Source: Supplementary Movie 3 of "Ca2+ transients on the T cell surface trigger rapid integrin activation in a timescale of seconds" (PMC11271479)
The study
The authors examine how calcium at the T cell surface relates to activation of the integrin αLβ2 and to T cell behaviour in blood vessels, using isolated mouse T cells and two-photon imaging in living mice.

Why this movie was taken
It compares control T cells (left) with T cells pretreated for 30 min with 100 µM SKF96365, a blocker of store-operated and other calcium entry channels (right). Mouse splenic T cells carrying calcium and integrin reporters were labelled with Cell-tracer 647 and injected into the tail vein of mice whose abdominal skin had received imiquimod cream for 2 days (psoriasis model). Subcutaneous venules were filmed under anaesthesia. Vessels (dextran Texas Red, CD31-Alexa Fluor 594) and T cells are both red. Top row: "Volume" view, scale bar 100 µm (printed "uM"). Bottom row: closer "Spots" view with the vessel surface drawn by software; each white spot is one T cell. Dashed rectangles mark a region the authors single out. Clocks (min:s) differ slightly: left 0:00 to 1:43, right 0:01 to 1:48.

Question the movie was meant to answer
Does blocking calcium entry affect how T cells behave in venules of inflamed skin?

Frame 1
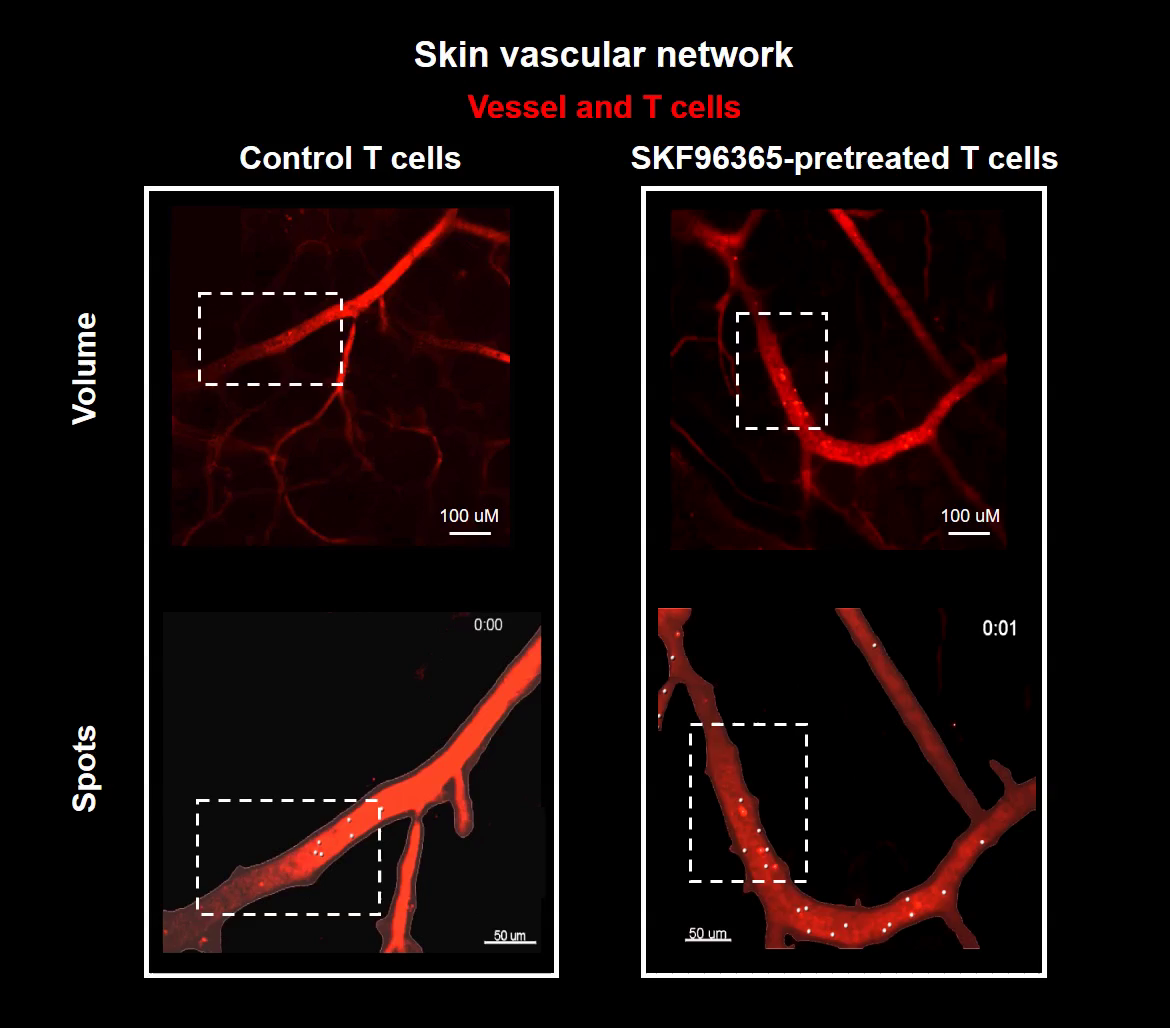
T cells in these venules are being tested at the step where blood-borne cells catch on the vessel wall. In inflamed venules generally, endothelial cells display selectins, chemokines and ICAM-1. A passing T cell rolls on selectins, chemokine signals switch its αLβ2 from a bent, weakly binding form to an extended, high-affinity one, and αLβ2 then grips ICAM-1 so the cell can arrest and crawl against the shear of flow. Imiquimod, a TLR7 agonist, probably has this skin's endothelium in such a state. Because SKF96365 was given to the T cells before injection, the comparison mainly probes calcium entry in the T cell rather than in the vessel, although the drug is not specific to one channel.

At the start, dextran-filled venules with side branches already carry T cells in both conditions. About half a dozen marked control cells lie in or at the edge of the boxed segment, three of them clustered, while roughly twenty treated cells are scattered through the box, the downstream or upstream bend and neighbouring branches. These are different vessels, so the higher count cannot be read as a drug effect; cell delivery, calibre and flow may differ. A single frame also cannot separate arrested cells from rolling or flowing ones: how long each cell stays put will tell. The calcium and integrin reporters are not shown here.

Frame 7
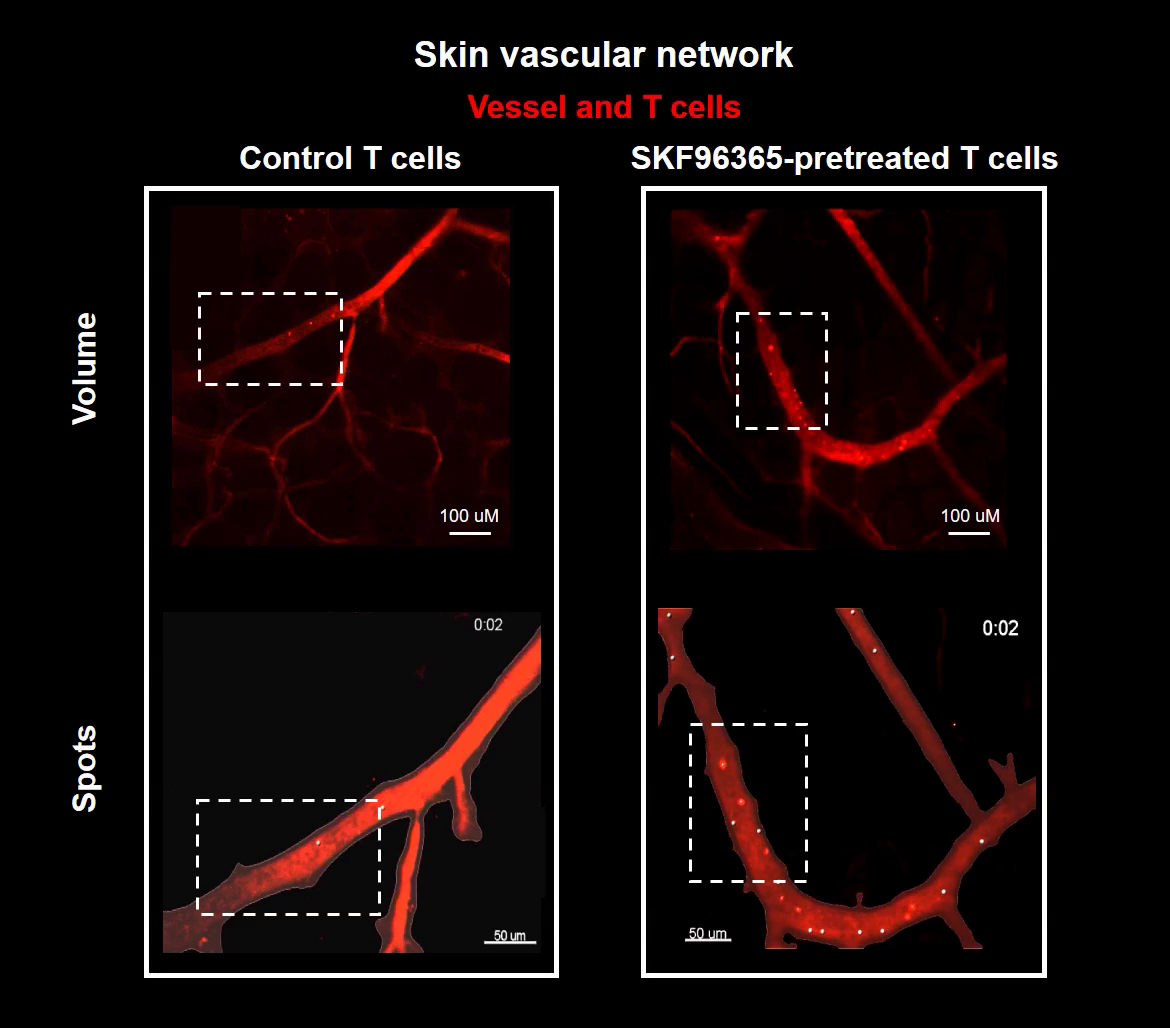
Both T cell populations contain a mix of cells that hold on to the wall and cells that probably pass by, and a second or two is enough to start separating them. Among control cells, one member of the cluster and one cell at the box edge keep their places to within a few micrometres. A second boxed site stays marked for about a second before its signal is lost, and the other sites empty almost at once. Rolling leukocytes usually travel several micrometres or more per second, so the persistent cells are at least briefly tethered, perhaps by αLβ2 on ICAM-1.

SKF96365-pretreated cells can also stay put: one in the box and several in the bend and branches keep their positions, so blocking calcium entry has not abolished short-term retention.

Marked cells fall in both vessels, but two bright treated cells in the box remain after losing their markers, so a lost spot need not mean detachment. Stable arrest needs longer dwell times.

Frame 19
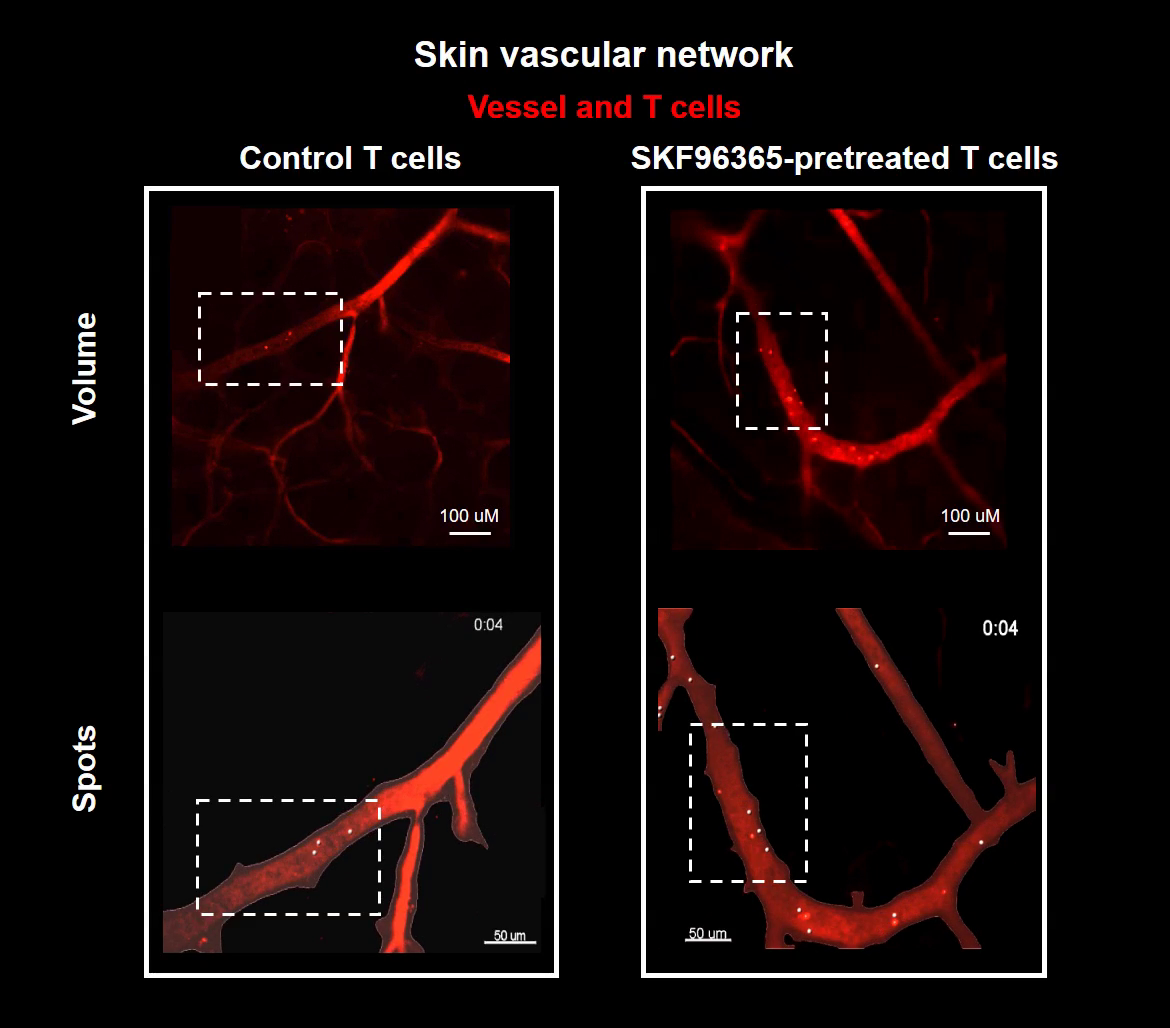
T cells in both vessels keep exchanging: a few hold their place on the wall while others come and go within a second or so. In the control box, one member of the starting cluster has now stayed in place for about four seconds, since 0:00, which fits tethering rather than free flow. By 0:03 two more cells are marked close to it, near the sites that emptied earlier, and marked cells are still there at 0:04, shifted by about 10 µm. They could be slow rollers, or faster cells replacing one another along the same stretch of wall. The edge cell lasts until 0:03, then loses its marker.

Some SKF96365-pretreated cells also hold: two in the box, one where the bend meets its side branch and one on the limb near the fork have kept their sites since 0:01. Many positions around the bend change. The upper bright, unmarked cell, visible until 0:03, is gone at 0:04, so it was held only briefly or left the focal plane. Retention and turnover coexist in both conditions, so no drug effect is yet distinguishable.

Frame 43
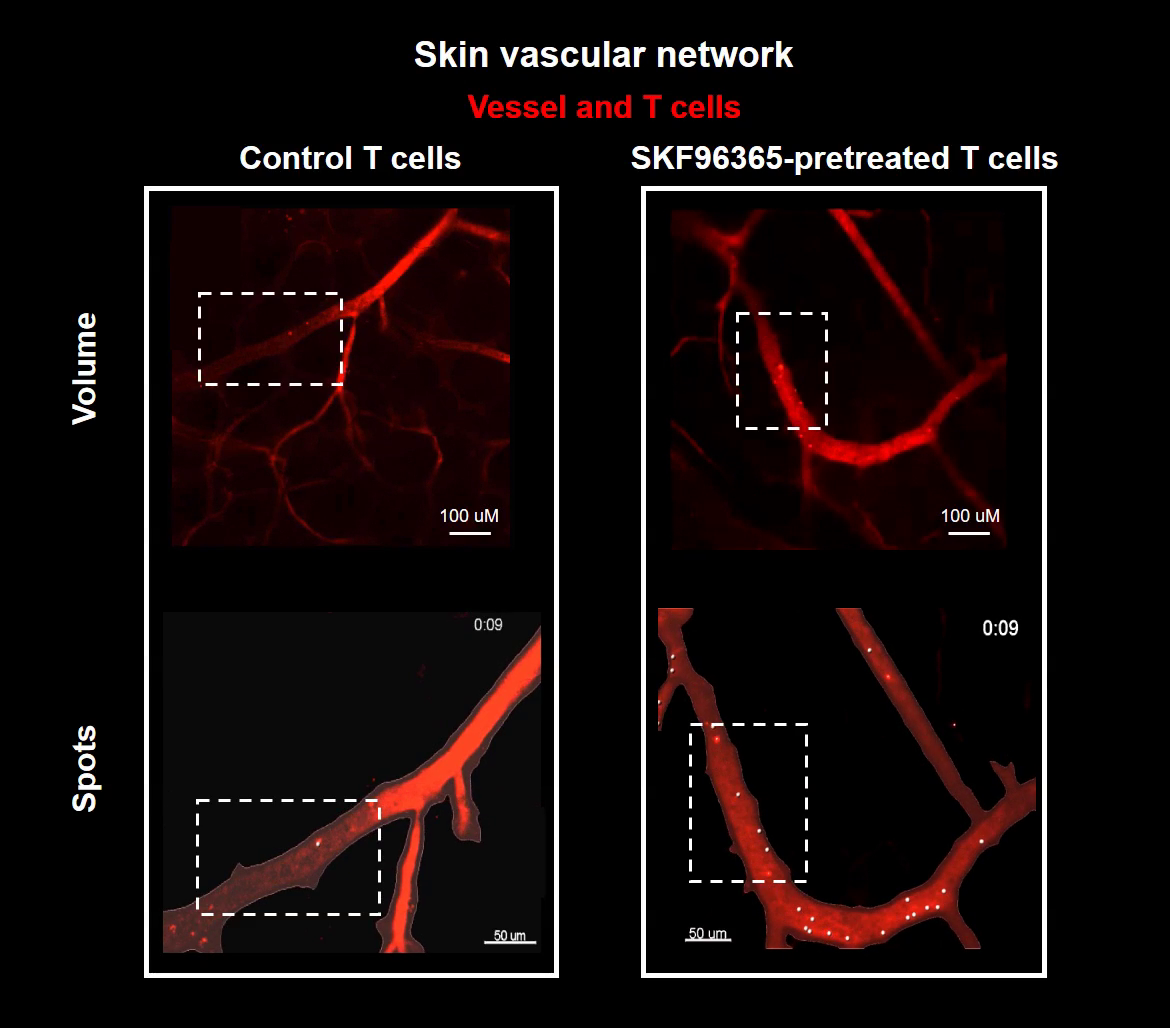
T cells in both vessels now separate into held and rolling cells. One control cell in the box has kept its place since 0:00, about 9 s, too long for free flow and suggestive of adhesion, though short of the more than 30 s used elsewhere to define T cell adhesion (PMC5821889). Its neighbours are not captured: from 0:04 to 0:09 at least one bright cell passes it and travels along the wall away from the vessel junction at about 35 µm/s, a selectin-type rolling speed. This shows that blood enters the control box from the junction end.

SKF96365-pretreated cells hold at least as long: two in the box, one where the bend meets its side branch and one on the limb near the fork keep their positions from 0:01. Calcium entry blockade has therefore not prevented retention over this time, perhaps because selectins or already active integrins suffice.

Around them, turnover is fast. Marked cells in the bend rise from about three to seven within a second, dip to five at 0:07, then reach about twelve in mostly new positions. That probably reflects uneven delivery of passing or briefly tethered cells rather than steady accumulation.

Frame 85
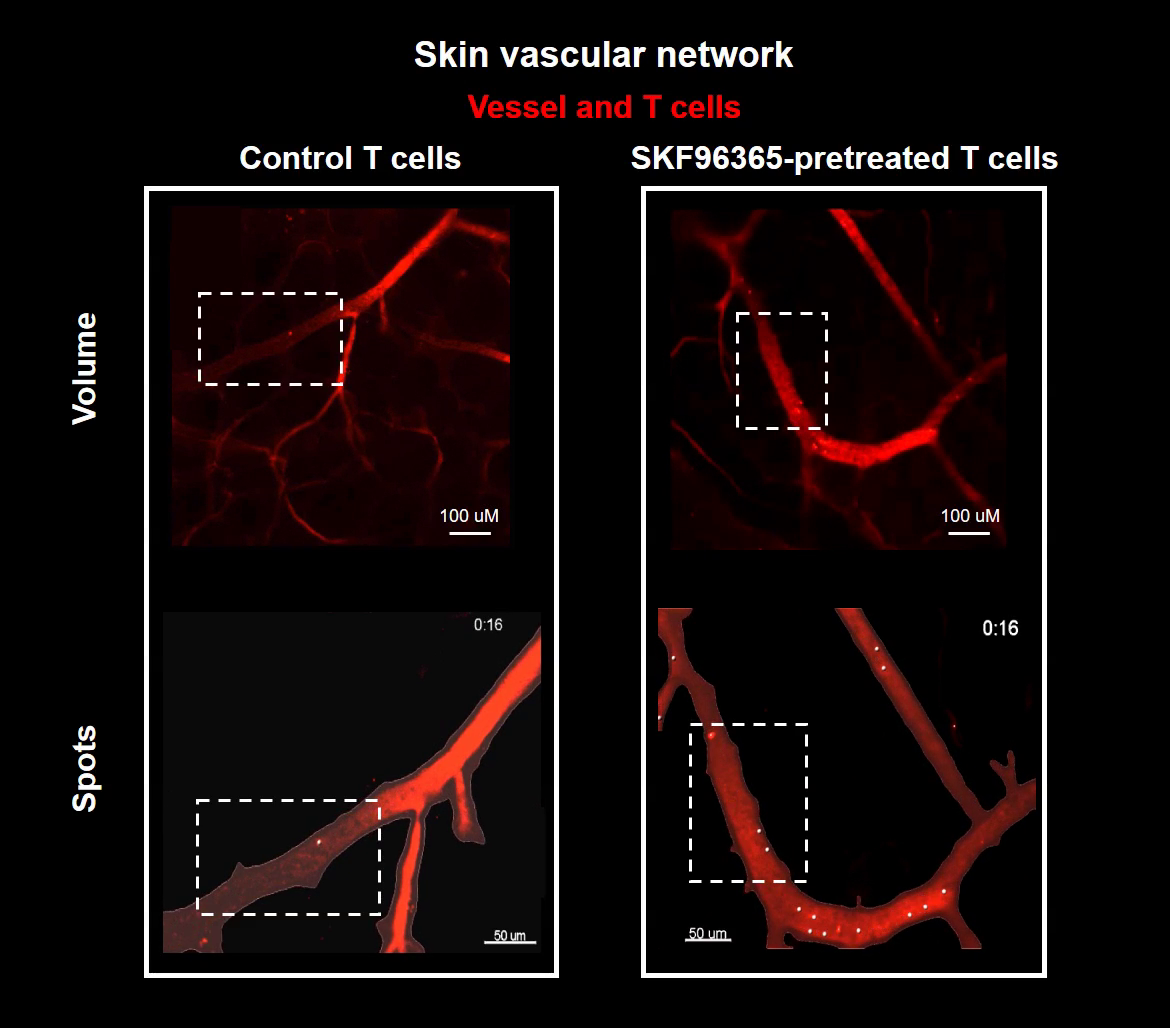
T cells in both vessels now separate more clearly into a small adherent set and a large transient one. One control cell has kept its position in the box since 0:00, about 16 s, more consistent with integrin-supported adhesion than with rolling, though still short of firm arrest. Another bright control cell passes it at about 0:12 and by 0:14 has travelled some 50 µm along the box, away from the junction, at 20–30 µm/s: it rolls by rather than being captured.

Two SKF96365-pretreated cells in the box and one where the bend meets its side branch have been present at their sites since 0:01, about 15 s, so retention does not obviously depend on calcium entry. Some stays end: the cell on the limb near the fork is marked through 0:15 but not at 0:16. At the far fork one site is empty at 0:10 and again at 0:15, so cells there may be successive arrivals.

Bend counts climb to roughly twenty by 0:15 and fall to about seven within a second. Most of those cells therefore probably pass or tether briefly, without accumulating.

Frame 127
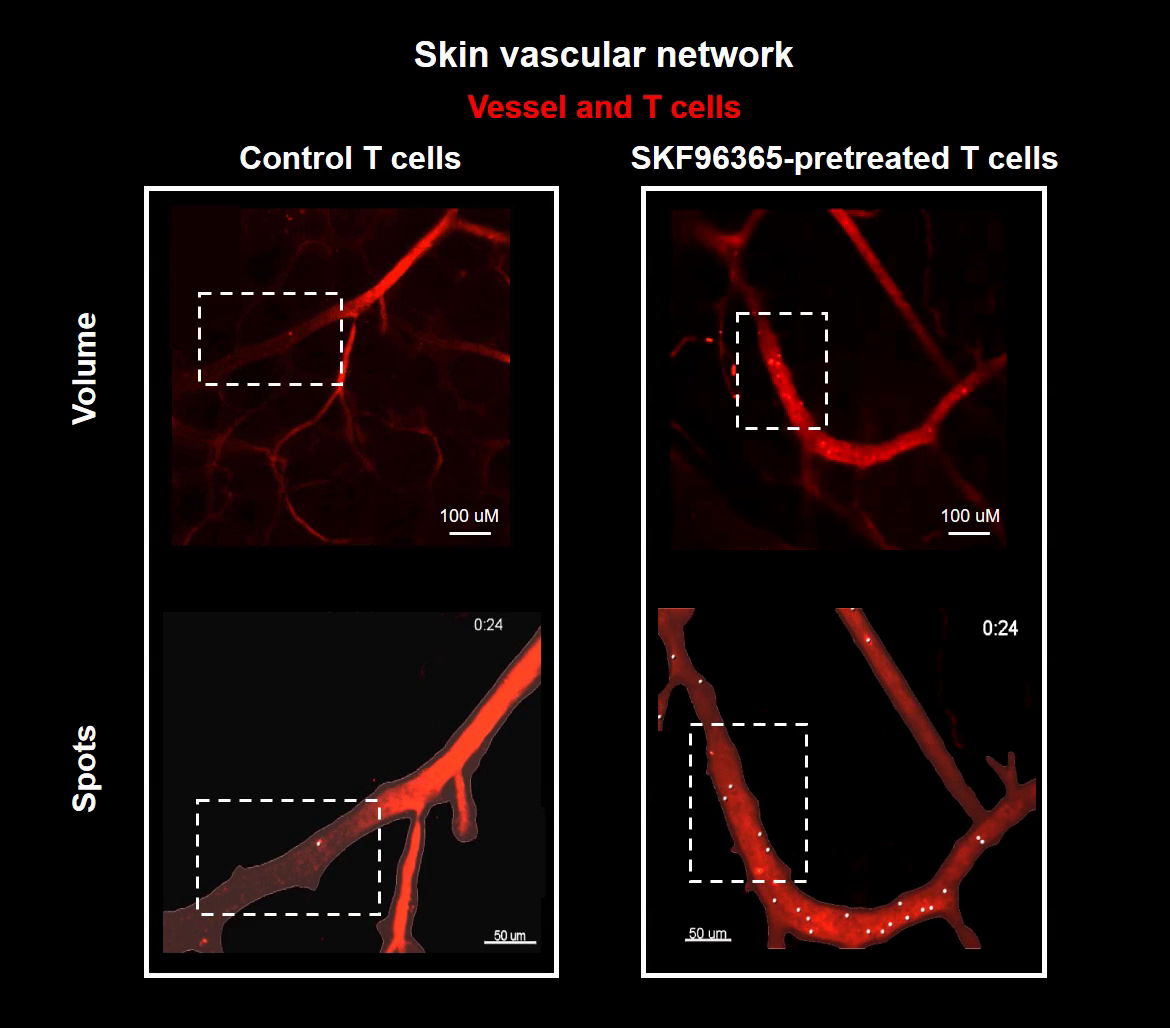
One control T cell is probably now firmly adherent: it has kept its place in the boxed segment since 0:00, about 24 s, with no visible crawling. Holding that long against flow fits αLβ2 gripping ICAM-1, although it is still short of the 30 s benchmark and the cell could also be lodged. It is the only marked cell in the box, although faint bodies are beginning to show at a few other places along the wall.

SKF96365-pretreated T cells match it. The cell low in the box has been found at the same wall site in almost every image since 0:01, about 23 s, and so has a cell where the bend meets its side branch. The other long-held box cell is gone by 0:17, after about 15 s, so its release is a real loss of grip or a fall below detection. Extra cells show up higher in the box from 0:18 in shifting positions, as expected of rolling or passing cells, and bend counts keep swinging without building up.

Bright elongated bodies in a thin side branch at 0:18 and 0:24 may be T cells squeezing through or dextran-filled plasma between red cells. No calcium dependence is yet visible.

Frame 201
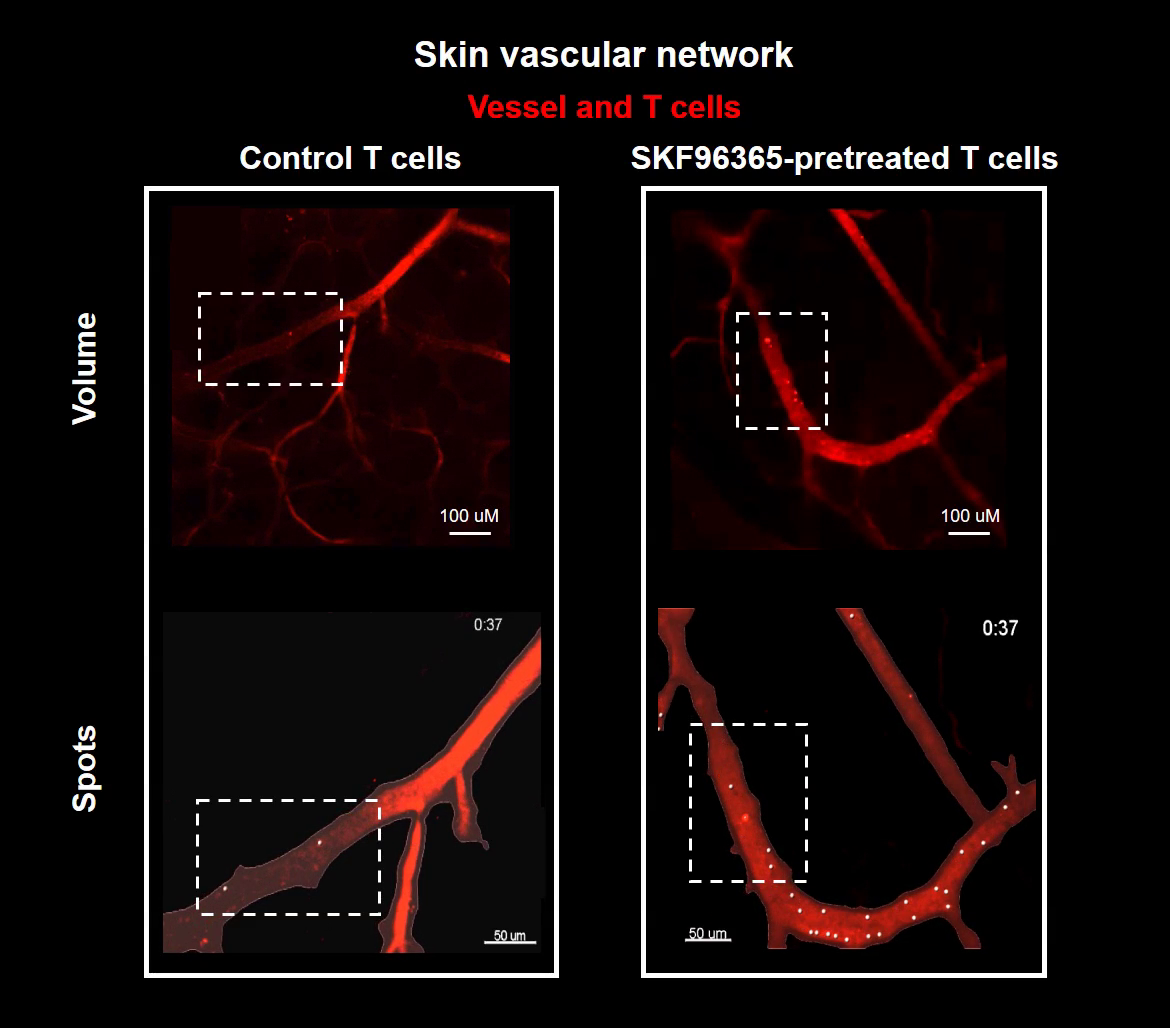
The persistent control T cell now passes the 30 s benchmark for firm arrest: it keeps its place in the boxed segment throughout, about 37 s since 0:00, without resolvable crawling. That is consistent with αLβ2 gripping ICAM-1, although lodging remains possible. A second control cell is marked farther along the box at 0:29–0:30, 0:34 and 0:37, always at one site where a faint body can be made out between the marks. It is therefore more likely a held cell near the detection limit than a repeat visitor.

SKF96365-pretreated T cells pass the same benchmark. The cell low in the box has been at its wall site for about 36 s since 0:01, and the cell where the bend meets its side branch equally long, its body staying visible when it is briefly unmarked. Calcium entry blockade has therefore not prevented firm arrest in these cells; αLβ2 activated before or independently of this entry, other adhesion molecules or incomplete block could explain it.

Higher in the treated box, cells change position every couple of seconds, as expected of rolling or passing cells.

